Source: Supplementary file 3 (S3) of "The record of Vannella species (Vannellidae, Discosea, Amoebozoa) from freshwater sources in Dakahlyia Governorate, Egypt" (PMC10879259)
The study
The authors collected water monthly for one year at the inlets of five water treatment plants on the Damietta branch of the Nile and nearby canals in Dakahlyia Governorate, Egypt. They examined living amoebae by light microscopy, and described and measured four unnamed Vannella species, distinguished by morphology only. In this genus the cytoplasm is divided into a clear part (hyaloplasm) and a granular part (granuloplasm); cells can take a locomotive form, on a surface, or a floating form.

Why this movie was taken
It records the locomotive form of one of the four, Vannella sp.3, and was used to follow its locomotion. It is a single phase-contrast view of a live cell in a drop of concentrated water sample between slide and coverslip. No stain or fluorescent marker is mentioned; the colour has no stated meaning. There are 56 frames; frame interval and scale are not given, and no clock or scale bar is visible in the first and last frames. The surrounding particles differ between those frames while some dark blurs stay fixed, so the field may have been shifted during filming.

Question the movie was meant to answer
How does this amoeba move, and do its shape and size change as it does so?

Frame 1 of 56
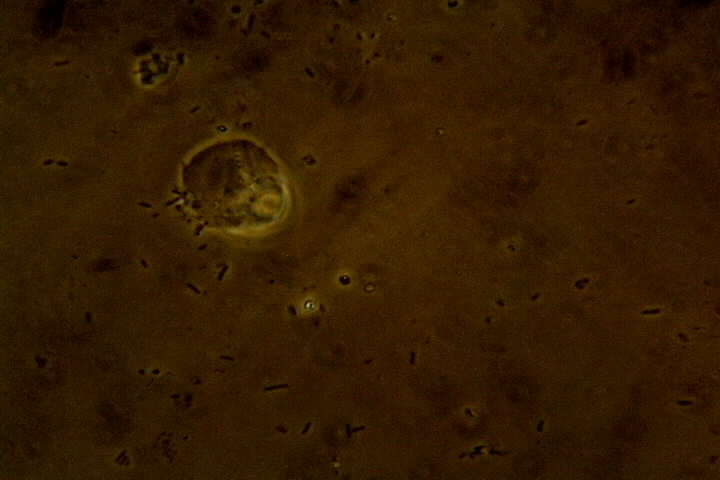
The system is a single crawling amoeba, Vannella sp.3, among rod-shaped and other small particles, probably bacteria, some of which may be its food. In Vannella generally, a crawling cell flattens into a fan or semicircle. Its front is a broad sheet of clear hyaloplasm, thought to be filled with an actin network and largely free of organelles, while the granuloplasm behind holds the nucleus, vacuoles and food. Actin assembly and adhesion at the front, with contraction and release at the rear, would carry the cell forward without separate finger-like pseudopodia. The movie tests how steadily this works, and whether outline and size change with it.

Here the amoeba is in a compact, nearly round form, with no radiating pseudopodia of the floating type. Its cytoplasm is already polarized: a smooth, uniform zone, probably hyaloplasm, occupies one side, and granules crowd the other around a round, pale body that could be a contractile vacuole or the nucleus. The stronger halo beside the granules suggests the cell is thicker there. If this is the usual front-rear layout, the cell should advance on its clear side, but one frame cannot show direction. Rods cluster at one margin; whether they are stuck to the cell, being ingested or merely touching it is unresolved.

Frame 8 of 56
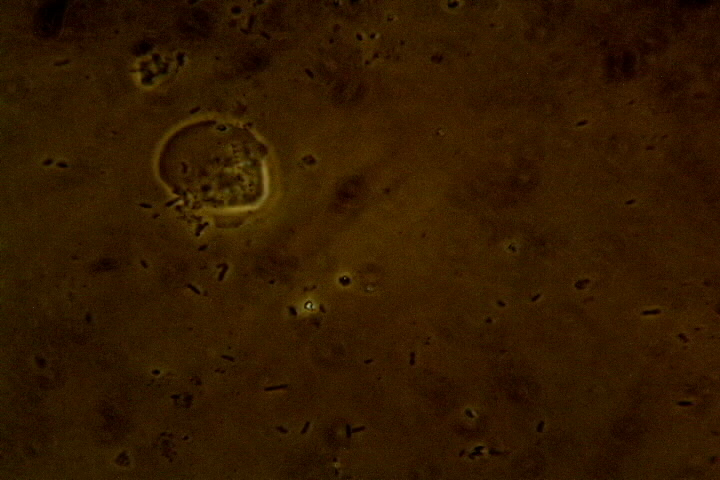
The amoeba is crawling toward its clear side, as the first note's polarity predicted, and its rear vacuole empties as it goes. The hyaloplasmic margin has advanced by more than a quarter of cell length past particles that stayed put, and the granular rear has followed by slightly less, so overall size is little changed. The outline, however, has gone from nearly round to a D, with a broad, curved front and a straighter, bright-edged back. Actin-driven spreading in front with contraction behind would explain this, though neither is seen directly.

The pale body beside the rear margin, about a quarter of cell length across at first, shrinks to roughly a sixth by frame 3 and is gone by frame 4. The surrounding rods stay equally sharp, so a focus shift does not explain it. A contractile vacuole discharging water at the rear is the best reading, and it makes the nucleus an unlikely identity for this body. In Dictyostelium, too, the contractile vacuole lies at the rear of migrating cells and discharges there (PMC9344532).

The rod cluster kept its place rather than riding along, which argues against ingestion or firm attachment. A rod and a refractile particle now overlap the front without moving, so the sheet is sliding over or under them; a beaded row within the outline is also stationary. A faint, thin flap outside the rear edge could be cell margin that is slow to detach, or flat material being uncovered.

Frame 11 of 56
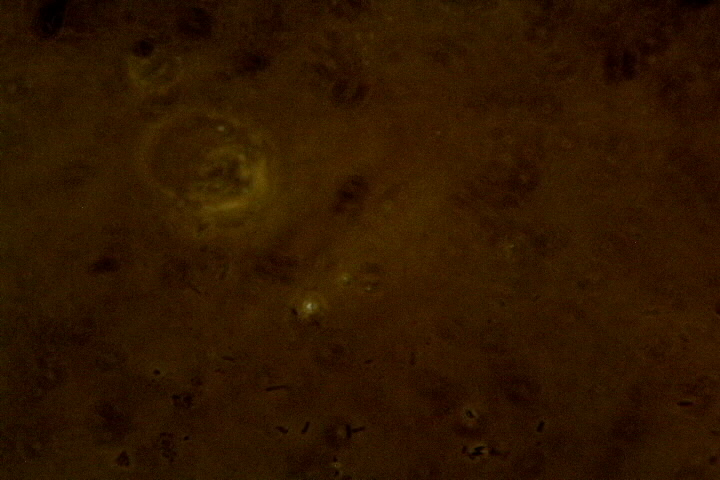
The amoeba keeps gliding toward its hyaloplasmic side, by only a few percent of its length while it can be followed. The clear front edge and bright-edged granular rear shift by similar amounts, so the cell translates without obvious elongation and keeps its D-shaped outline. This suggests that spreading in front and retraction behind remain coupled, probably through actin assembly and rear contraction.

The rear edge draws away from the thin flap, which stays in place as the gap widens. This fits a strip of cell margin still adhering to the glass, although underlying material being uncovered is also possible. The refractile particle, rod and beaded row inside the outline stay fixed while cytoplasm moves past them, strengthening the case that they lie outside the cell.

At the end, focus is lost around the cell and its neighbours together, so its fainter outline is not evidence of rounding or detachment. The remaining brightness on the granular side is consistent with a thicker granuloplasm.

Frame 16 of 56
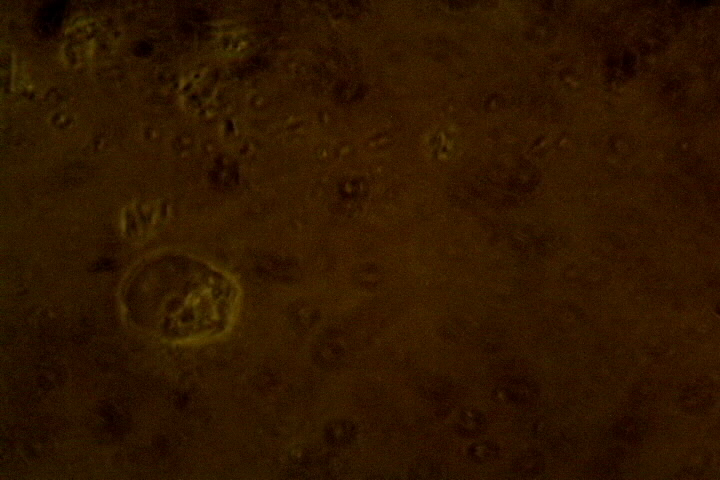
The amoeba keeps gliding toward its clear side while its interior stays sorted. Focus settles on a level through the cell, leaving the rods on the glass blurred, and a smooth hyaloplasmic front and a rear packed with granules and round, vacuole-like bodies become distinct. One dark, round body at their boundary advances with the cell, so it is probably inside it: a food vacuole, or possibly the nucleus. No large pale vacuole is visible at the rear, as expected if the contractile vacuole has emptied and not yet refilled. The refractile particle stays put and now overlaps the granuloplasm, further evidence that the amoeba is passing over or under it.

Before the final field shift, the cell advances by about a sixth of cell length, the same pace as before. The D-shaped outline and size hold, consistent with coupled spreading and retraction. The large final displacement is a field shift, since a neighbouring rod cluster moves equally.

The flap cannot be judged at this focus, because the rods beside it are blurred too. Its nature stays open between slow membrane detachment and material on the glass.

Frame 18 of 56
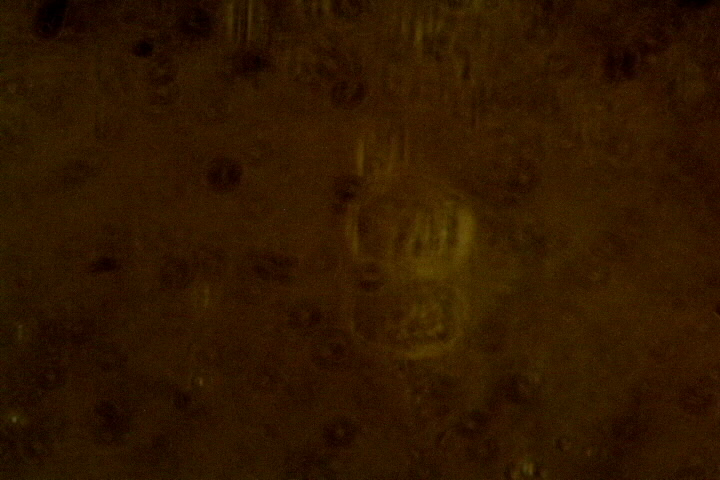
The amoeba shows no measurable crawling or change of shape over this interval, because the whole slide is being moved. Its sudden displacement is shared by the rod cluster and other particles, which smear in the same direction. The two stacked outlines are one cell caught at two positions during that shift, not a dividing amoeba: each repeats the same layout, with clear hyaloplasm on one side and granuloplasm on the other. The brief stretched appearance is likewise motion blur, not cell elongation.

The useful biological point is that the cell keeps its place beside the rod cluster and its front-rear polarity through the move. This suggests it is still attached to the same surface and has not rounded up or switched to the floating form, although blur would hide small changes at its edge. Whether adhesion and the presumed actin-driven advance continue undisturbed must wait for a steady view.

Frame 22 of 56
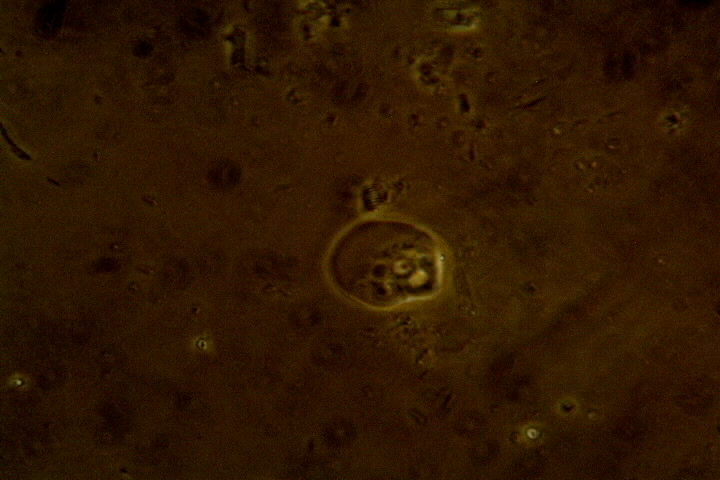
The amoeba comes through the slide movement still crawling, and it never stopped. Measured against substrate particles last seen sharply before the disturbance, it has gained about two-fifths of cell length by frame 21, the same average pace as at the start. Front and rear still keep step, and length and width hardly change. This supports coupled spreading and retraction and answers the earlier doubt about adhesion: mechanical disturbance did not make the cell round up, pause or reverse.

The broad front stays smoothly curved while the rear is straighter and slightly angular, as expected if contraction and release occur there, though neither is directly visible. The rod cluster is passed along the flank without being engulfed.

A pale, round body has appeared near the rear, where none was visible after the early vacuole vanished. It widens from about a tenth to a seventh of cell length. It is absent from earlier frames in which the rods were as sharp as in frame 21, so focus alone does not explain it; the contractile vacuole is probably refilling. Its uneven outline at the end may reflect smaller vesicles joining it. A ring-like body with a distinct dark centre nearby could be a food vacuole with its contents or the nucleus with its nucleolus.

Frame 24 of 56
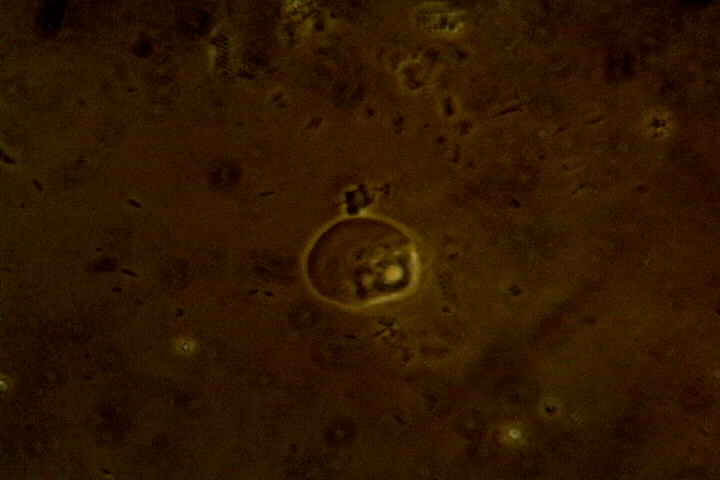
The amoeba keeps gliding toward its clear side by a little under a tenth of cell length. Most of its displacement is another slide movement shared with the rods, and the streaked granules midway are motion blur rather than cytoplasmic streaming. The D-shaped outline and size hold, consistent with spreading and retraction still being matched.

The pale, round body travels with the rear edge rather than with the rods, so it is inside the granuloplasm. It is now rounder and about a sixth of cell length across, clearly wider than in frame 21, when the rods were similarly sharp; this favours a contractile vacuole filling. The ring-like body and many granules fade as surrounding rods sharpen, suggesting that these organelles lie at a different height, as expected in a thick granuloplasm. The hyaloplasm stays uniform and free of visible granules, so organelles remain excluded from the leading sheet while the cell moves.

The beaded row that earlier lay within the outline is now on the glass behind the cell, which confirms that the amoeba passed over or under it. The thin flap is also there, left well behind, so it is not margin still being pulled by the cell; it is shed material or debris that was uncovered.

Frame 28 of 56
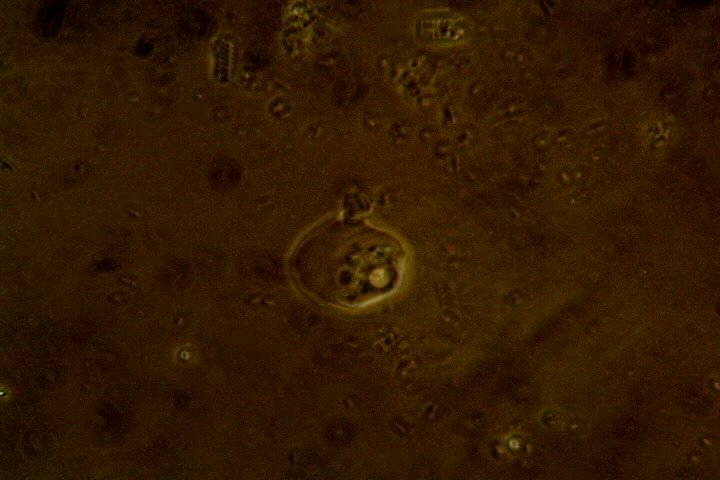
The amoeba keeps gliding toward its clear side while one flank now meets the stationary rod cluster. Front and rear advance almost equally, by about a sixth of cell length over the interval, so spreading and retraction still look matched. The apparent lengthening at the start coincides with a focus change and is not good evidence of elongation.

The outline does change. The D-shape becomes more angular as the flank rises to a blunt point at the rods and straightens between that point and the rear. The rods stay in place relative to other particles, so the cell is neither pushing nor carrying them. Probably the margin adheres to the cluster while the rest slides past, although overlap at another height could look similar. No engulfing cup or vacuole is visible there.

The dark, round body at the front of the granuloplasm sharpens and travels with the pale vacuole, keeping its spacing; it could be the nucleolus or a food vacuole. Organelles are thus carried forward together, and the hyaloplasm remains free of granules.

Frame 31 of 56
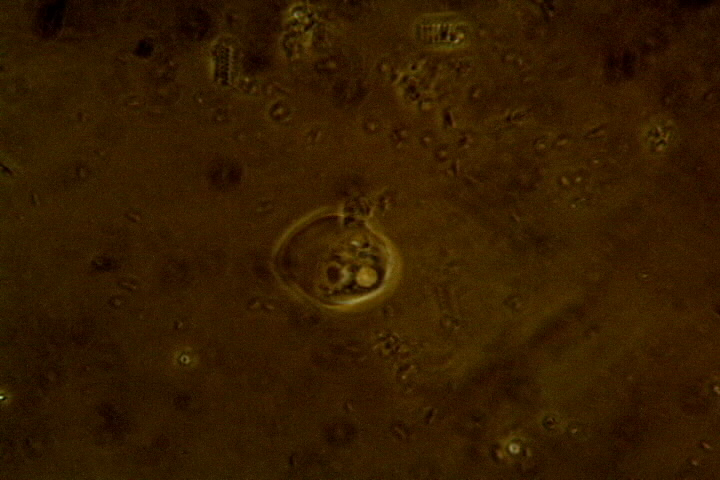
The amoeba glides on at its usual pace, its front and rear each advancing by about a seventh of cell length past the stationary rods. One larger step near the end is matched by a doubled step in the slow drift of the slide, so it is probably a gap in the recording rather than a burst of speed. Spreading and retraction remain matched, and size barely changes. The cell's path also bends slightly toward the rod cluster.

The outline keeps remodelling. The hyaloplasmic front narrows to a blunt angle, and the flank behind the rods becomes slightly concave, making the cell more rhomboid than D-shaped. The cluster now overlaps the margin without moving with it. Local adhesion there, while the rest of the cell moves on, could explain the indentation, but the cell may simply be passing over or under the rods; no ingestion is visible.

The granuloplasm keeps pace. Its pale vacuole travels at nearly constant size, with no sign of emptying. The dark body now shows a paler surround, making a nucleolus within the nucleus more plausible, though a vacuole is still possible. Smaller granules change arrangement, probably through cytoplasmic movement.

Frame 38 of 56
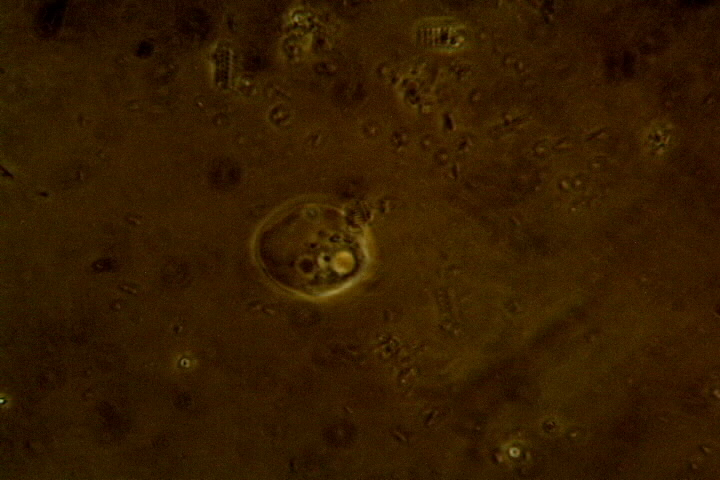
The amoeba keeps gliding at a steady pace, veering further toward the flank with the rods. Front and rear each advance by about a quarter of cell length, so spreading and retraction stay coupled and size barely changes. The angular outline relaxes into a rounder one with a broad, curved front, while the stationary rods end up beside the rear flank. The earlier indentation was therefore local and temporary: any adhesion there did not hold the cell back, and the rods were not visibly engulfed.

A small, round, blurred body appears over the hyaloplasm around frame 34 and travels obliquely toward the front and flank margin at nearly twice the speed of the cell and its rear vacuole. A particle riding forward on the upper membrane would behave this way if the cell surface rolls over like a tank tread, although this is a guess from one particle. A vesicle moving through the clear zone is the alternative, in which case organelle exclusion is not absolute.

The granuloplasm moves forward as its smaller granules rearrange. The dark-centred body now looks ring-like, keeping a nucleus with nucleolus plausible. The pale vacuole widens to about a fifth of cell length while the background particles hold their sharpness, so it is probably filling.

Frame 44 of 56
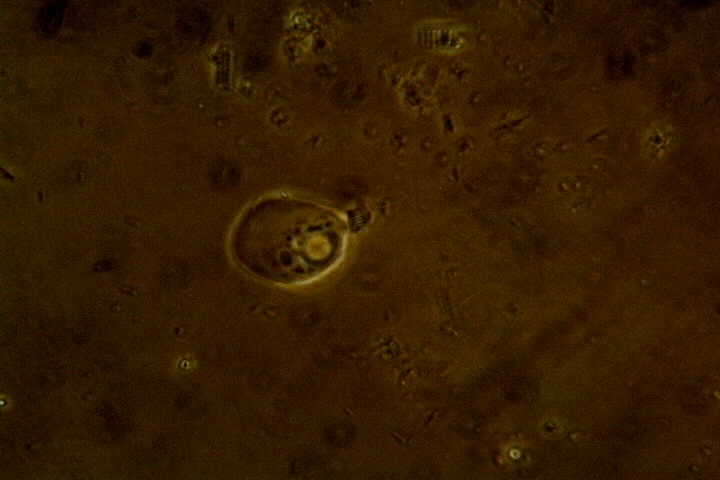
The amoeba keeps gliding toward its clear side at a nearly steady rate, front and rear each advancing by between a fifth and a quarter of cell length. Spreading and retraction thus remain matched overall, although one rear corner now lags: as the cell leaves the stationary rods, its margin is drawn into a short point touching them, and the flank ahead straightens. The cell becomes egg-shaped and slightly narrower. The sharpening point favours local adhesion to the cluster under tension more than simple overlap. The rods barely move, so any attachment does not drag them along or stop the cell, and they remain outside it.

The small round body sharpens as it nears the flank margin and slows from well above the cell's speed until it lies in the bright edge itself. Its change of height while reaching the edge suits a surface particle carried to the rim somewhat better than a vacuole; no discharge is visible.

The pale vacuole widens further, to nearly a quarter of cell length, with background particles equally sharp, so filling is the likely cause. Beside it, dark bodies now line up toward the lagging corner, perhaps granules or food pulled into line by cytoplasmic movement.

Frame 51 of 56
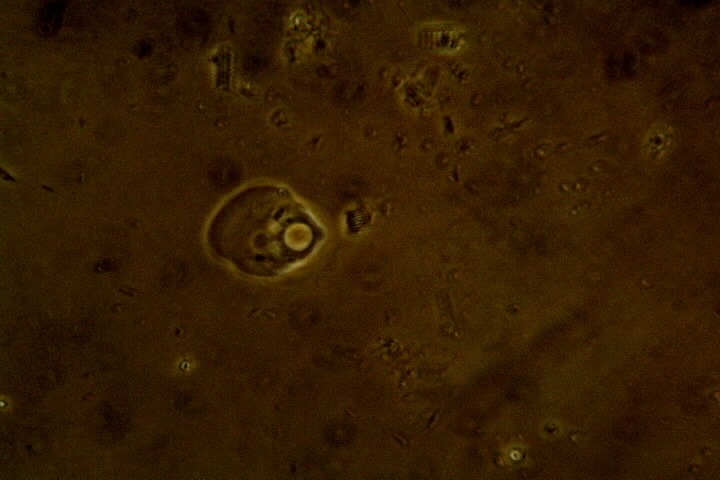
The amoeba breaks free of the rods and keeps gliding, front and rear each advancing by about a fifth of cell length. Its drawn-out corner stays in contact while the body moves on, then separates, leaving a widening gap. The released tip shortens and moves toward the midline as a pointed rear, while the rods stay put. This supports a temporary adhesion that yielded under tension, probably aided by rear contraction, with no sign of engulfment.

The pale vacuole reports the same strain. It stretches to about 1.3 times longer than wide along the direction of travel as the corner is drawn out (frame 48), then is round again by frame 50, just after release. Tension or squeezing in the narrowed rear would do this, though fusion with a small vesicle could too. It ends wider, at about a quarter of cell length, with the background equally sharp, so filling continues and no emptying occurs in this interval.

The hyaloplasm remains a broad, rounded lobe, but a shallow notch forms on the flank away from the rods, perhaps from uneven spreading or local adhesion. Shape thus changes more than overall size.

The small body at the other flank now stays nearly fixed on the substrate while the cell advances, as a surface particle would if it had been carried to the rim and then caught between cell and glass.

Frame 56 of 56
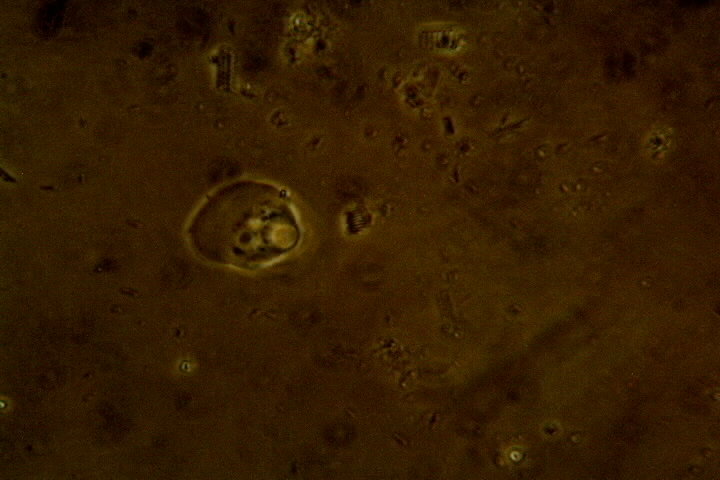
The amoeba ends the movie still gliding toward its clear side, front and rear each advancing by about a sixth of cell length, so spreading and retraction remain matched. The pointed rear left by the detachment from the rods is absorbed into a smooth, rounded margin within the first few frames, as expected if cortical tension and rear contraction recover slack membrane. The hyaloplasmic front then becomes bluntly angular, probably because it spreads unevenly.

The flank notch stays nearly fixed on the substrate while the cell passes it, sliding rearward along the outline and flattening. This favours a local contact over a moving fold. The small body on the other flank also stays put and ends beside the rear, strengthening the case that it is outside the cell.

The nucleus-like body and pale vacuole travel together while dark granules rearrange around them. The vacuole stops widening at about the size its predecessor had before vanishing at the start, and it comes to lie close against the rear margin. Its edge softens although the background stays sharp, so it has probably changed height or shape within the cell. It does not empty before the movie ends. Overall, this cell's locomotion is steady, with flexible shape and little change in size.

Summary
Vannella sp.3 crawls as one flattened, polarized cell. A granule-free sheet of hyaloplasm leads, and the granuloplasm follows with its vacuoles and a probable nucleus. In other amoebae, actin is concentrated at the cell edge and in the frontal hyaloplasm (PMC11673790), and assembly and adhesion in front with contraction behind would drive the cell; none of these is directly visible here.

The cell starts nearly round (frame 1), becomes D-shaped by frame 8, and glides toward its clear side at about 4% of its length per frame. Defocus and slide movement disturb frames 11–24, but substrate particles show that crawling continued at the same average pace throughout. From frame 24 to 56 it advances about 1.2 body lengths, front and rear keeping pace; over the whole movie it covers about two. Its flank meets the rods and becomes angular (frames 28–31), then relaxes (38). A rear corner is drawn out against them (44), detaches (about 49), and rounds off by frame 54. Meanwhile a rear vacuole empties (frames 1–4), reappears (by 19) and widens to its former size (by 51). No radiating floating form appears. Real speed is unknown because the frame interval is not given.

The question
The movie answers it partly. The amoeba moves by continuous, steady gliding behind a broad hyaloplasmic front, without separate pseudopodia, its front and rear advancing by similar amounts. Frames 24, 38 and 56 show this best, since stationary particles give a reference. Its shape does change: nearly round (1), D-shaped (8–24), angular (28–31), rounder (38), egg-shaped with a drawn-out corner (44), and bluntly angular in front (56). Its projected area stays within about 5% of its mean in well-focused frames, so size hardly changes. Thickness, volume, absolute speed and the force-producing mechanism cannot be judged, and one cell cannot establish what is typical of this species.

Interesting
First, the rear vacuole goes through most of one cycle while the cell crawls about two body lengths. It shrinks and vanishes within three frames at constant focus, is absent through frame 15, and then grows from about a tenth to a quarter of cell length. Rapid emptying and slow refilling identify it, with good confidence, as a contractile vacuole, and the crawling pace does not visibly change as it empties. A pale vacuole at the rear of the Vannella sp.2 cell in the companion movie also vanishes abruptly. In Dictyostelium the contractile vacuole likewise lies at the rear of migrating cells (PMC9344532). Filming at a known frame rate and different osmolarities should change the cycle time.

Second, the cell contacted the rods, was drawn to a point, and released without visible ingestion (frames 28–51). Temporary adhesion under tension is likely, and the vacuole was briefly stretched as the corner was drawn out (48). Why no phagocytosis followed is unknown; the rods may be too firmly stuck or unsuitable as food. Offering loose and immobilized rods, with interference reflection imaging of contacts, would test this.

Third, a small body crossed the hyaloplasm at nearly twice the cell's speed (34–38), slowed as it reached the flank margin (38–44), and then stayed fixed on the substrate while the cell passed it (44–56). That sequence is what a surface particle would show if the upper membrane rolled forward over a stationary underside. Confidence is low, as it is one particle of uncertain identity and height, and a vesicle expelled at the margin is an alternative. Tracking surface-bound beads in three dimensions would distinguish them.

